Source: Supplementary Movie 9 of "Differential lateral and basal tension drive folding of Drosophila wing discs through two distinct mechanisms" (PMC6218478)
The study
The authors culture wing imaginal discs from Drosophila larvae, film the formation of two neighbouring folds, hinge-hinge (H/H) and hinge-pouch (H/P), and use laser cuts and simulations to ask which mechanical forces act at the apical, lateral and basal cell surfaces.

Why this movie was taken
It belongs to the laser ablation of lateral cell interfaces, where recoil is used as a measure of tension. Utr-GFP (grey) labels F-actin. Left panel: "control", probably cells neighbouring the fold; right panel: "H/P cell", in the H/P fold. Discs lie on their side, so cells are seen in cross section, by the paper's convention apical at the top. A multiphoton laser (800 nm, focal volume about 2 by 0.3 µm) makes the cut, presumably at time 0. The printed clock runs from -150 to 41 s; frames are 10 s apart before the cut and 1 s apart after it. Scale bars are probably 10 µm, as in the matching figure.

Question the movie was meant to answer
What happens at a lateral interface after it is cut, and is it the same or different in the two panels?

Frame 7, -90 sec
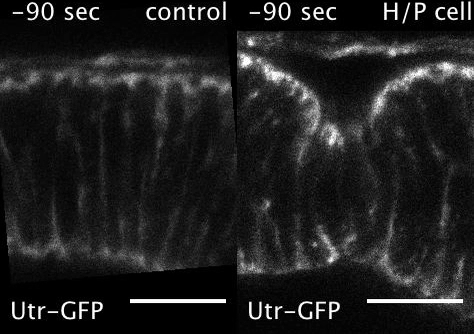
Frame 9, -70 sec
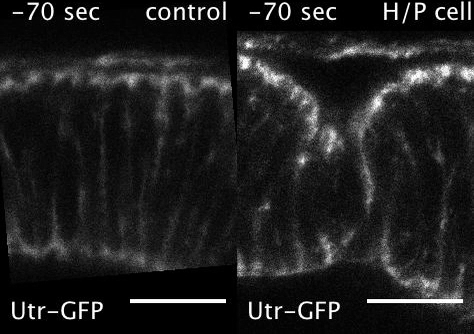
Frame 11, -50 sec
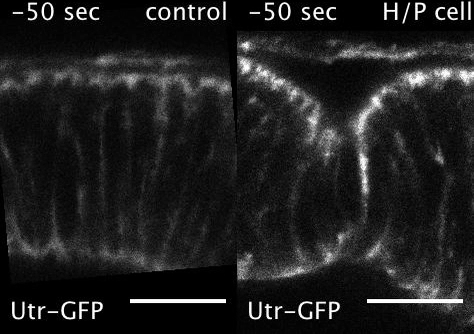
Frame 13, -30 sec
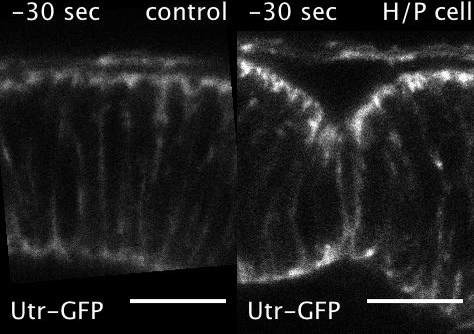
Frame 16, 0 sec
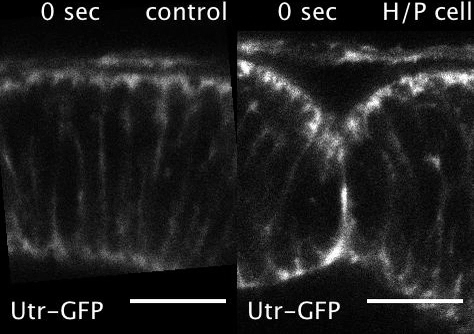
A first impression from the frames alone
The cut strut may be two cortices around a vanishing cell sliver, not one interface. Seen: the F-actin-rich interface below the far shoulder moves steadily toward the fold axis while a second one appears beside it. The space between them narrows from about 3 µm to about 1 µm, and by -10 s they form one dense line ending in a basal patch. Inference: a thin cell may be squeezed out of this plane, or the section slides to its edge, and the laser would then sever two closely apposed actin cortices. Summed cortices would raise both the signal and the recoil compared with a single control interface. A cell being squeezed at mid-height would also be an unusual way to build a fold strut.

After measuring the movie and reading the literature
Cut actin line is mostly one bright interface
In the one fold cut shown, two cell walls draw together before the laser fires, but the bright line at the cut looks like mainly one wall that gained actin while the other dimmed; a second wall hidden within about a quarter of a micrometre cannot be ruled out, and the two are seen apart only below the cut.

What could not be tested comes first: there is one event, one optical plane and no membrane marker, so neither a squeezed cell nor a hidden second wall can be proved or excluded. A width test came out ambiguous.

The movie asks whether lateral walls of H/P fold cells are under tension. The first reader saw two walls close into one line before the cut and suspected that two actin cortices around a squeezed cell were cut together.

The approach is real. Just below the later cut the walls are 1.9 um apart at -40 s and 0.6 um at 0 s. But the bright right-hand wall does not become the dense line. It loses 75% of its signal in 10 s and is near background in the upper half by 0 s, while the left wall brightens and its bright segment moves basally. At the cut level the right wall is no longer detectable as a separate line; 10 and 22 px lower it is.

The plainest reading, at 0.65, is a lateral actin pulse on mainly one wall. Movie 6a shows one such pulse with no merging, and the paper reports this flow in H/P cells (Fig. 6c). The lone right wall was earlier about as bright and as wide as the final line. Total signal at y191-203 rises more than threefold, too much for adding two lines.

Evidence against: the left wall widens from 0.48 to 0.55 um between -10 and 0 s, which a second wall 0.2-0.25 um away could produce (simulation). At other heights total signal changes only 0.7-1.6-fold, so summing may play a part there. The right wall also fades faster than any lateral band in Movie 6a (75% against 47%), and lateral cells well away from the cleft change while the control panel does not, so the section may be shifting.

Below the cut the two walls stay apart, and the retracting stump is forked. The drawn cut is about 2.8 um wide and covers the position of the second wall. Whether that wall was cut or added to recoil is untested, and one example says nothing about the paper's 15 cuts.

Fig. 6h appears to show the same cut with two strands before it; Supplementary Fig. 7 has no lateral cut. No text read mentions the second line. Neighbour changes along the height of pseudostratified cells are known in mouse lung, and tensile apico-basal cables in leg disc. What remains is a modest caveat about one example.

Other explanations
(1) Section shift changes which interfaces are in view (may act together with the main reading). For: best-aligned 50 s correlation before the cut is 0.32-0.71 (left flank) and 0.59-0.84 (right flank) against 0.95-0.96 in the control panel (shifts capped at 6 px, so partly underestimated); R loses 75% in 10 s against at most 47% for either lateral band of Movie 6a; the left wall of an earlier cell fades over frames 4-6 without converging. Against: peripodial layer aligns at 0.94-0.96; fold tissue in Movie 6a also decorrelates (0.61 at 50 s). Probability 0.55 that it contributes.
(2) A hidden pair under about 0.25 um at the cut level. For: 0.48 to 0.55 um widening; R separate until -10 s. Against: width is within single-line range. 0.3.
(3) Cell actively squeezed at mid-height. For: gap falls 1.9 to 0.6 um at y205; bright single-cell rings about 2.7 um wide in Movie 6b. Against: no clear ring collapse seen; one plane. 0.2.
(4) Summed cortices alone explain the brightness. Against: signal at y191-203 rises over 3-fold, more than a sum of the two lines at -30 s. It is not excluded as a part: at y185 and y215-233 the total changes only 1.2-1.6-fold, as a plain sum nearly would. 0.05 at the cut level.
(5) A second interface adds to recoil. The marked cut covers R's position, and the R-side bump in the stump also moves basally, about 2 um while the tip moves about 3.8 um. Untested; 0.3.

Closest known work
PMC6218478 (opened): nearest; same cut, reports the lateral F-actin flow and higher recoil; not the second line. PMC6658619 (passages opened): leg disc, actomyosin cable in apoptotic cells, recoil in 13 of 14 cable cuts and 3 of 17 control lateral cuts; intracellular cable, dying cells. PMC8570695 (passages opened): mouse lung cells change neighbours along the apical-basal axis and over time, so narrowing profiles in one section are expected; no cuts. PMC8887740 (abstract only): model with separate apposed cortices. Left as new: only the note that in this example a second interface lies within about 0.7 um just below the cut.

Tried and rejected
My first draft said the final line was no wider than single walls; it left out L alone (0.47-0.48 um) and another interface (0.42 um) from a check, which are narrower. Corrected. Its 5% R share at the cut came from fits; the fit-free test finds no R above the mirror side there. Some fits are unstable. Fixed summation as sole source of brightness: rejected at y191-203 only. Repeated frames: none indicated; saturation at most 0.22%. Rigid drift alone: not enough, within the 6 px search. Close-pair count in Movie 6b Y-Z: 72 lines, 7 gaps, none under 1.5 um, but the detector was not validated on a known close pair, so no evidence of absence.

